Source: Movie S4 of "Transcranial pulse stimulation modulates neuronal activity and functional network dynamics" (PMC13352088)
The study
The authors apply transcranial pulse stimulation (TPS), ultrashort (about 3 µs) pressure pulses from a clinical handpiece, to the heads of mice and study neuronal activity and brain networks.

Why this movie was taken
It is one of the wide-field epifluorescence recordings made before, during and after TPS. It most likely shows an isoflurane-anaesthetised GCaMP+ mouse, with the calcium indicator in neurons (brighter when calcium rises). The top of the head was depilated and covered with ultrasound gel; a fiberscope viewed the brain at an angle under 488 nm light. Single panel; the colours appear to code fluorescence intensity (dark red to yellow to white), but no colour scale is printed. Pixel resolution was about 40 µm in the recording. Acquisition was 20 frames per second; the movie's own timing is not given and many frames are repeats. Protocol: baseline, then bursts of 100 pulses at 4 Hz, two at 0.05 and one at 0.25 mJ/mm², separated by 1 min intervals. Burst times are not marked in the frames shown.

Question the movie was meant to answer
Does the fluorescence signal change over the recording with TPS, and if so where, when and how?

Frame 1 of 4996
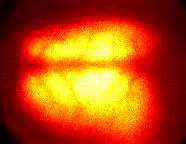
Two cortical hemispheres are seen from above, most likely through depilated scalp, skull and gel, in an anaesthetised mouse whose neurons carry GCaMP. When neurons fire, calcium enters through voltage-gated channels and, at synapses, NMDA receptors; GCaMP binds it and brightens, then dims over tenths of a second to seconds as pumps and exchangers clear the calcium. Each pixel therefore pools many cell bodies, dendrites and axons, mostly from superficial cortex, and scattering hides single cells.

The hemispheres are separated by a dim midline band, where the superior sagittal sinus probably absorbs light with its haemoglobin. The cortex narrows toward one end, probably the frontal pole, and broadens toward the other. Signal is strongest in medial cortex at mid-length and fades laterally; one hemisphere is brighter and looks broader, which the oblique view and uneven illumination could explain. Dimmer gaps between bright patches may be vessels or uneven expression.

This single frame shows resting fluorescence plus any ongoing activity, so bright cortex is not necessarily active cortex. Under isoflurane, cortical neurons often alternate between silence and synchronous bursts. The experiment asks whether pressure pulses add calcium responses to that background, directly or through auditory and somatosensory pathways; blood-volume changes could also alter the signal.

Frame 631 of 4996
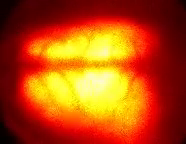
Cortical neurons in both hemispheres probably fired several brief shared bursts of calcium entry, each settling back to resting level. The largest is centred near frame 109 and is over by frame 136; smaller ones follow near frames 352-370, 433 and 586, and the cortex is at its starting level by the current frame. Both hemispheres rise together, and posterior cortex gains at least as much as the brighter medial mid-length cortex. Repeated bilateral rises separated by quiet suit the burst-suppression that isoflurane produces, in which recurrent excitation and callosal fibres recruit both sides before calcium is cleared. The midline band brightens too, so scattered light contributes. With burst times unmarked, nothing ties these rises to TPS.

The resting pattern is otherwise unchanged, including in lateral cortex, so it mostly reflects indicator expression, optics and tonic calcium, with little bleaching. The oblique dark lines crossing each hemisphere keep their places as brightness changes, which favours fixed absorbers, probably surface veins, over gaps in activity.

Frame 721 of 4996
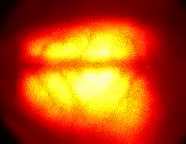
Cortical neurons show no resolvable change in population calcium over this interval. Both hemispheres hold the same pattern, with GCaMP signal highest in medial cortex at mid-length. The brightest patch in the broader hemisphere looks slightly fuller now, but it varies by about as much between neighbouring frames, and the opposite hemisphere does not clearly follow.

A steady signal does not mean silent neurons. Sparse or unsynchronised firing adds little to a pixel that pools many cells, and calcium entry can be matched by extrusion and uptake into stores. What the movie argues against here is a large, synchronous burst like the one suspected earlier, at least one lasting long enough to be caught; a brief transient could fall between the sampled moments. This quiet stretch could be baseline, a pause between TPS bursts, or stimulation without a visible response, and the unmarked timing cannot separate these.

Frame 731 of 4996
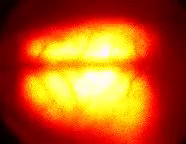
Cortical neurons in both hemispheres probably entered a synchronous burst, ending the quiet stretch. GCaMP signal rises together in medial cortex, near the probable frontal pole and in posterior cortex. Most of the rise is already present halfway through the interval and still holds now. With no side visibly leading, the shared onset fits recurrent excitation spreading through callosal and thalamocortical connections. In other work on isoflurane in rats, bursts start at a shifting focus and cross both hemispheres, typically within 100 milliseconds (PMC7835516), which these frames could barely resolve. Sustained brightness would reflect continued firing or GCaMP's slow release of calcium.

The dim midline brightens about as much as the cortex, so light scattered from both sides probably contributes there. Posterior cortex gains proportionally more than medial cortex, and the vessel-like lines keep their places, which argues against uniformly brighter excitation light or movement, although neither the display scale nor its ceiling is known. Added blood volume would more likely absorb light and dim the cortex. Without burst times, this could be a TPS response or a spontaneous isoflurane burst; its spread across both hemispheres does not suggest activation confined to one small target.

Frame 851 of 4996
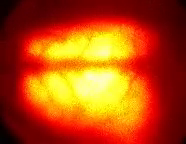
Neurons across both hemispheres are probably leaving the synchronous burst, and calcium is being cleared toward rest. GCaMP signal falls steadily over roughly the first half of the interval, then nearly levels off, with only small wavering by the current frame. Fast decay followed by a slower tail is what population firing that has stopped or thinned would give. Calcium pumps, Na⁺/Ca²⁺ exchangers and uptake into stores lower free calcium, and the indicator then unbinds. In other work on anaesthetised cortex, potassium-driven afterhyperpolarisation, synaptic depression and inhibition help end such bursts; which acts here cannot be seen.

The decline is bilateral and keeps the resting map, with medial mid-length cortex still brightest and posterior and lateral cortex visibly dimmer. No travelling edge appears, so the cortex seems to switch off together, as it switched on. Delayed inflow of blood, absorbing light, could deepen the fall. The reversal makes the rise a transient, but does not separate TPS from spontaneous bursting.

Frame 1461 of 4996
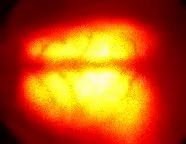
Cortical neurons in both hemispheres probably kept firing shared bursts for a long stretch, fell quiet, and then fired more separated ones. GCaMP signal is raised, with fluctuations, from about frame 874 to 1099 and drops to rest near frame 1108. A brief rise follows near frame 1171 and a longer one at about frames 1207-1261. Signal is then mostly at rest, apart from a short rise near frame 1360, until it starts upward again around the current frame. Medial and posterior cortex rise on both sides, and no side visibly leads.

Alternation between strong and weak population signal resembles the burst-suppression known from isoflurane anaesthesia, in which a recovered network reignites and then fatigues. The spacing is irregular, so no rhythm can be read.

The brightening at the current frame is greatest at the posterior-lateral edge of the broader hemisphere and continues into the gel beyond the cortex. Stray light or a change in the gel therefore probably adds to it, and it should not be read as a local gain in firing. Bursting like this needs no pulse to trigger it.

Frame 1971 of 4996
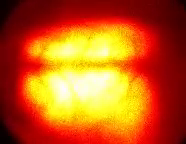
Cortical neurons in both hemispheres probably fired a cluster of shared bursts early in this interval, fell quiet, and are starting another burst now, while a separate slow brightening crosses frontal cortex. GCaMP signal is raised on both sides at about frames 1468-1540 and 1558-1630, then returns near rest. At the current frame, medial and posterior cortex of both hemispheres step up together, which suits renewed recurrent and callosal recruitment.

The slow frontal brightening is probably not neuronal. It first appears near frame 1800 in the gel beyond the lateral edge of the broader hemisphere, where no cortex lies, and is stronger there than in the adjoining cortex. It then advances across frontal-lateral and medial frontal cortex and the midline, and ends as a straight band that continues past the outer edge of the opposite hemisphere. Light scattered from active cortex should fade outward from the cortex, so a moving reflection or shifting gel fits better. Frontal neurons beneath the band may also be active, but this signal cannot show it. Any link of the bursts to TPS stays open.

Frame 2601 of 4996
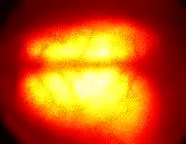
Cortical neurons probably kept firing brief shared bursts while the slow band across frontal cortex faded. GCaMP signal in both hemispheres, including posterior cortex outside the band, rises together near frames 1980-2010, 2200, 2332-2360, 2404-2422 and 2503-2539, and falls back after each. The network therefore still alternates between synchronous firing and quieter spells, as earlier, with no visible wave running from frontal to posterior cortex.

The band itself stays strong until about frame 2200 and then declines gradually to the current frame. Frontal-lateral cortex of the broader hemisphere and medial frontal cortex opposite dim together, and so do the midline and the gel beyond both cortical edges along the same line. This shared course outside the brain points to changing reflection or gel as the main cause, not to frontal neurons winding down. The decline lasts several hundred frames, against about sixty for the fall after the burst at frame 731, which also sets it apart from calcium clearance and indicator unbinding. A smaller neuronal or blood-volume change hidden beneath the band cannot be excluded. Frontal cortex remains somewhat above its level before the band appeared.

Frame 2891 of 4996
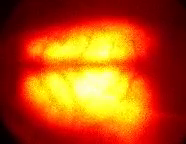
Cortical neurons in both hemispheres probably fired further shared bursts, a brief one near frame 2620 and a repeated one at about frames 2818-2881. GCaMP signal rises together in medial, posterior and frontal cortex at each, and between them most of the opposite hemisphere lies at or slightly below its level early in the recording. Several rises caught within the second event suggest that a recovered network reignited more than once before fatigue or inhibition ended it.

The remaining frontal brightening fades, continuing the loss of the band that ran beyond the cortex, so it need not mean falling frontal activity. A strip of posterior-lateral cortex in the broader hemisphere ends brighter than it started, but the strip is narrow and straight and runs on past the cortical edge into the gel. A reflection or a fold in the gel explains that shape better than a patch of active neurons, and a backward shift of activity is not supported. Spontaneous bursting and a TPS response remain possible for the shared bursts.

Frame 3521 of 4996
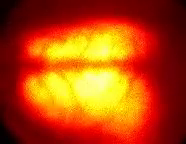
Cortical neurons in both hemispheres probably fired two clear shared bursts, at about frames 3043-3088 and 3367-3403, with quiet cortex between and after them. GCaMP signal rises in frontal, medial and posterior cortex on both sides and returns to rest each time, as in the earlier bursts. The network therefore still switches between synchronous firing and near-silence, which burst-suppression would give.

Posterior-lateral cortex of the broader hemisphere loses its extra brightness over roughly the first half of the interval. The glow beyond the cortical edge, which lay along the same straight strip, fades with it, and the strip briefly strengthens again during the first burst. A change in reflection from the gel therefore explains the loss better than a fall in local firing.

Between bursts, medial and posterior cortex of both hemispheres end slightly below their level early in the recording. Modest bleaching, more absorbing blood or less tonic activity could each cause this. Neither burst can be tied to TPS from this interval.

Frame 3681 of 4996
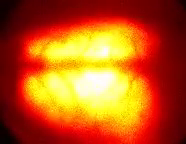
Cortical neurons in both hemispheres probably fired two brief bursts, and a larger shared rise is now under way. GCaMP signal rises on both sides near frame 3547, returns to rest by frame 3574, and rises weakly near frame 3601. It stays near rest through frame 3664, then jumps by frame 3673 and further by the current frame, in frontal, medial and posterior cortex alike. Shared onset with no leading side again fits callosal and thalamocortical coupling. The midline brightens at least as much as the cortex, so scattered light or a change in excitation light may contribute.

One small patch at the posterior-lateral margin of the broader hemisphere fails to brighten with its surroundings and becomes a dim notch as the rise begins. Local blood pooling, or gel or tissue disturbed by pressure, could cause this.

A companion recording shows a shared rise and a similar dim patch at nearly the same frame, and another shows the shared rise. That common timing favours a response to a programmed event, probably the stronger TPS burst, over chance isoflurane bursting, though auditory or somatosensory pathways could carry it.

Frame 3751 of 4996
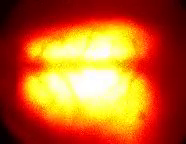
Cortical neurons in both hemispheres probably kept firing at a raised level instead of shutting down, so population calcium stayed high and climbed further. GCaMP signal rises by frame 3693, eases near frame 3704, recovers by frame 3716, wavers, and is highest around the current frame. Repeated recruitment before calcium is cleared could stack responses this way; a single prolonged active state with uneven firing would look similar. The rise at frame 3681 is therefore better read as the start of a sustained elevation.

Frontal and medial cortex gain on both sides, including near the frontal pole, while the posterior margin of the narrower hemisphere gains less. Medial mid-length cortex is near the display's ceiling, so its true gain is hidden. The dim notch at the posterior-lateral margin of the broader hemisphere persists.

The midline gains about twice as much as the frontal cortex beside it, more than scatter from that cortex should give, so less absorbing blood in the sinus or the display scale may contribute. Companion recordings begin a similar elevation at nearly the same frame, while a dim, noisy one stays flat. A programmed TPS burst is thus likelier than spontaneous bursting.

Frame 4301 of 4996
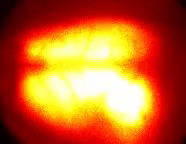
Neurons in posterior-lateral cortex of the broader hemisphere have probably begun a spreading depolarization, a slow wave of near-complete depolarization unlike the earlier bursts. As the shared elevation eases near frame 3907, GCaMP signal appears at a faint focus by frame 3934, just inward of the dim marginal notch, and is a distinct spot by frame 3970. Both hemispheres step up together again near frame 4069, then partly ease. The focus meanwhile enlarges unevenly until it reaches the display's ceiling and merges with medial mid-length cortex. The opposite hemisphere shows no matching focus, so brighter excitation light or callosal recruitment cannot explain it.

Growth from a point into adjoining tissue over hundreds of frames suits diffusion of potassium and glutamate, which depolarise neighbouring neurons and admit calcium. A focal seizure could resemble this; electrical or potassium recordings would help separate them.

Lateral cortex in front of the focus dims below its resting level from about frame 4100, perhaps because blood volume rises or neurons fall quiet. In rats, a laser-induced shock wave delivered to the brain through the skull triggered spreading depolarization with early widening of surface vessels (PMC3885400). Whether TPS did so here is unmarked.

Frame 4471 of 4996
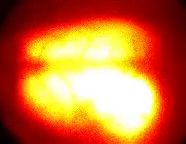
The suspected spreading depolarization probably keeps recruiting neurons around its focus in posterior-lateral cortex of the broader hemisphere. The region of saturated GCaMP signal enlarges step by step: it fills the recess beside medial mid-length cortex, then pushes backward and forward into lateral cortex. The dim lateral zone ahead narrows as the bright edge approaches, so tissue that had been quiet, or darkened by blood, now joins the rise.

The opposite hemisphere holds nearly steady. Spreading depolarization usually stays on one side because it needs continuous grey matter, whereas synaptic bursts readily cross through callosal fibres. Frontal cortex on the same side also changes little, so the wave has not visibly reached it.

The core stays at the display's ceiling, hiding whether calcium is still rising or starting to clear. A stationary source that simply brightens could also widen a saturated, light-scattered patch, and a focal seizure remains possible. Without burst times, a link to TPS is unproven.

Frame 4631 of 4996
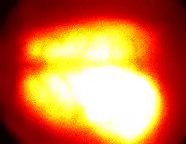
Neurons in posterior and lateral cortex of the broader hemisphere probably remain loaded with calcium while more neighbours join. Saturated GCaMP signal grows gradually, closing the last notch at the posterior-lateral margin and advancing forward into lateral cortex, where the dim zone keeps shrinking. It widens only slightly toward the midline and at the posterior edge, where scattered light may explain the gain. The stronger forward-lateral growth fits contiguous recruitment better than uniform brightening, although tissue already near the ceiling would saturate first.

Frontal cortex beyond the oblique vessel-like line barely changes, and the opposite hemisphere shows no matching rise, so neither callosal recruitment nor stronger excitation light accounts for this.

No trailing edge of recovery has appeared. A spreading depolarization should eventually leave clearing calcium and quiet neurons behind it, but display saturation could hide early recovery. Naming it one, as I did earlier, should therefore stay tentative; a sustained focal seizure or local injury could also hold calcium high. A link to TPS remains unproven.

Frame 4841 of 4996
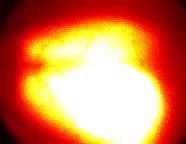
The suspected spreading depolarization has probably advanced into frontal cortex of the broader hemisphere, recruiting neurons that had stayed near their earlier level. Saturated GCaMP signal crosses the oblique vessel-like line by about frame 4736, so that line was no lasting barrier, although the bright frontal patch beyond it was already near the display's ceiling. It then fills the frontal patch and the formerly dim lateral zone, leaving a continuous oblique front, while the frontal pole ahead changes little.

Lateral cortex rose first and frontal-lateral cortex, which was well below the ceiling, is rising now. This ordered forward advance, with the posterior edge gaining only slightly, strengthens the case for contiguous recruitment by potassium and glutamate over a stationary brightening source. A spreading seizure remains possible, and uncertain scale and playback timing prevent comparing its speed with the few millimetres per minute known for spreading depolarization.

Medial mid-length cortex opposite also brightens and merges across the midline. Posterior and lateral cortex there gain gradually too, its frontal cortex gains less, and tissue-free gel beyond the cortex brightens as well. Scattered light probably explains most of this, though local callosal excitation could contribute. No recovery edge is visible within the saturated core.

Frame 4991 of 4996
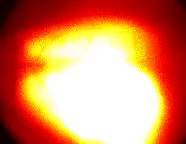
The suspected spreading depolarization probably keeps recruiting neurons forward and laterally through frontal cortex of the broader hemisphere, and is still advancing as the movie ends. Saturated GCaMP signal moves steadily toward the frontal pole along the same oblique front, and cortex just ahead, including the frontal pole, brightens before it saturates. The posterior edge hardly moves. Early potassium and glutamate spread could cause that leading rise, but so could light scattered from the front.

The opposite hemisphere brightens modestly in its frontal, lateral and posterior cortex and merges further beside the midline, while the gel outside the cortex also brightens. A broad, shallow gain without a front again fits scatter better than a second wave, though weak callosal drive remains possible.

Across the recording, brief, mostly bilateral and reversible rises gave way to a sustained shared elevation and then to a one-sided expansion from a posterior-lateral focus. Its recovery is never seen, so seizure or injury cannot be excluded. A companion recording develops a similar expansion from a similar place soon after its own shared rise, which favours a common trigger, but unmarked burst times keep the link to TPS indirect.

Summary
In this probably isoflurane-anaesthetised mouse, cortical neurons admit calcium when they fire, GCaMP brightens, and pumps and exchangers then restore rest. Each pixel pools many neurons, mostly superficial, seen through scattering tissue. For most of the recording both hemispheres probably fired in brief shared bursts, with signal returning near rest (for example near frames 109, 731, 874-1099, 1207-1261, 1468-1630, 3043-3088 and 3367-3403). Slow extra brightness over frontal cortex (frames 1800-2700) and in a posterior-lateral strip (near frame 2891) also covered the gel outside the cortex, so it is probably reflection and not firing. A larger shared elevation began at frame 3673, and a small patch at the posterior-lateral margin of the broader hemisphere turned relatively dim with it. As the elevation eased, a one-sided focus appeared close to that patch (frame 3934). It saturated the display by frame 4301, crossed into frontal cortex by about frame 4736, and was still advancing at frame 4991. Diffusing potassium and glutamate could drive such contiguous recruitment, as in spreading depolarization, but neither was measured and no recovery was seen.

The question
The movie answers this partly. Fluorescence clearly changes: reversible bilateral rises give way to a sustained shared elevation (from frame 3673) and then to a one-sided expansion from posterior-lateral cortex of the broader hemisphere (frames 3934-4991), the largest change shown. Its focal start and ordered forward growth argue against bleaching or brighter excitation light as the main cause.

A link to TPS is likely for the late events but indirect, because burst times are unmarked. Two companion recordings start a sustained shared elevation at nearly the same frame (about 3640-3655), and a dim, noisy one stays flat. Smaller shared rises also fall just after frames 1200, 2400 and 3600 in this recording and those two. If the file runs at 20 frames per second, that is one rise per minute after a one-minute baseline, as a TPS timetable might give, with the strongest burst third. The rises near frames 1200 and 2400 are no larger than others at unrelated times, so an effect of the weaker bursts is not established. Even a timed response could be auditory or somatosensory; in other work sounds evoke cortical bursts under deep isoflurane (PMC3504086). Saturation hides the size and any early recovery of the late event, and blood volume could alter the signal.

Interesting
1. A spreading-depolarization-like event may have begun at one focus (frames 3934-4991). Confidence is moderate; seizure or focal injury remains possible. One companion recording shows a similar expansion, while another shows only a bilateral elevation that returns to rest, so the shared rise does not always lead to it. In rats, shock waves delivered through the skull triggered spreading depolarization that stayed in one hemisphere when the exposed area was small (PMC3885400). DC-potential recordings, longer unsaturated imaging, NMDA-receptor block and sham TPS would test its identity and trigger.

2. The focus arose beside a small marginal patch that turned dim as the shared elevation began (frames 3673-3691); a companion recording shows the same order at a similar place. The patch may mark where pressure was highest, with blood, bubbles or injured tissue absorbing or scattering light. Confidence is high for the dimming and low for its cause. Moving the handpiece, mapping the pressure, and histology would test this.

3. Lateral cortex ahead of the focus dimmed below rest before it brightened (frames 4100-4300). Quiet neurons, or blood absorbing light, could explain this. I am confident of the dimming but not of its cause. Haemoglobin reflectance imaging and calcium-independent fluorescence alongside GCaMP would distinguish them.

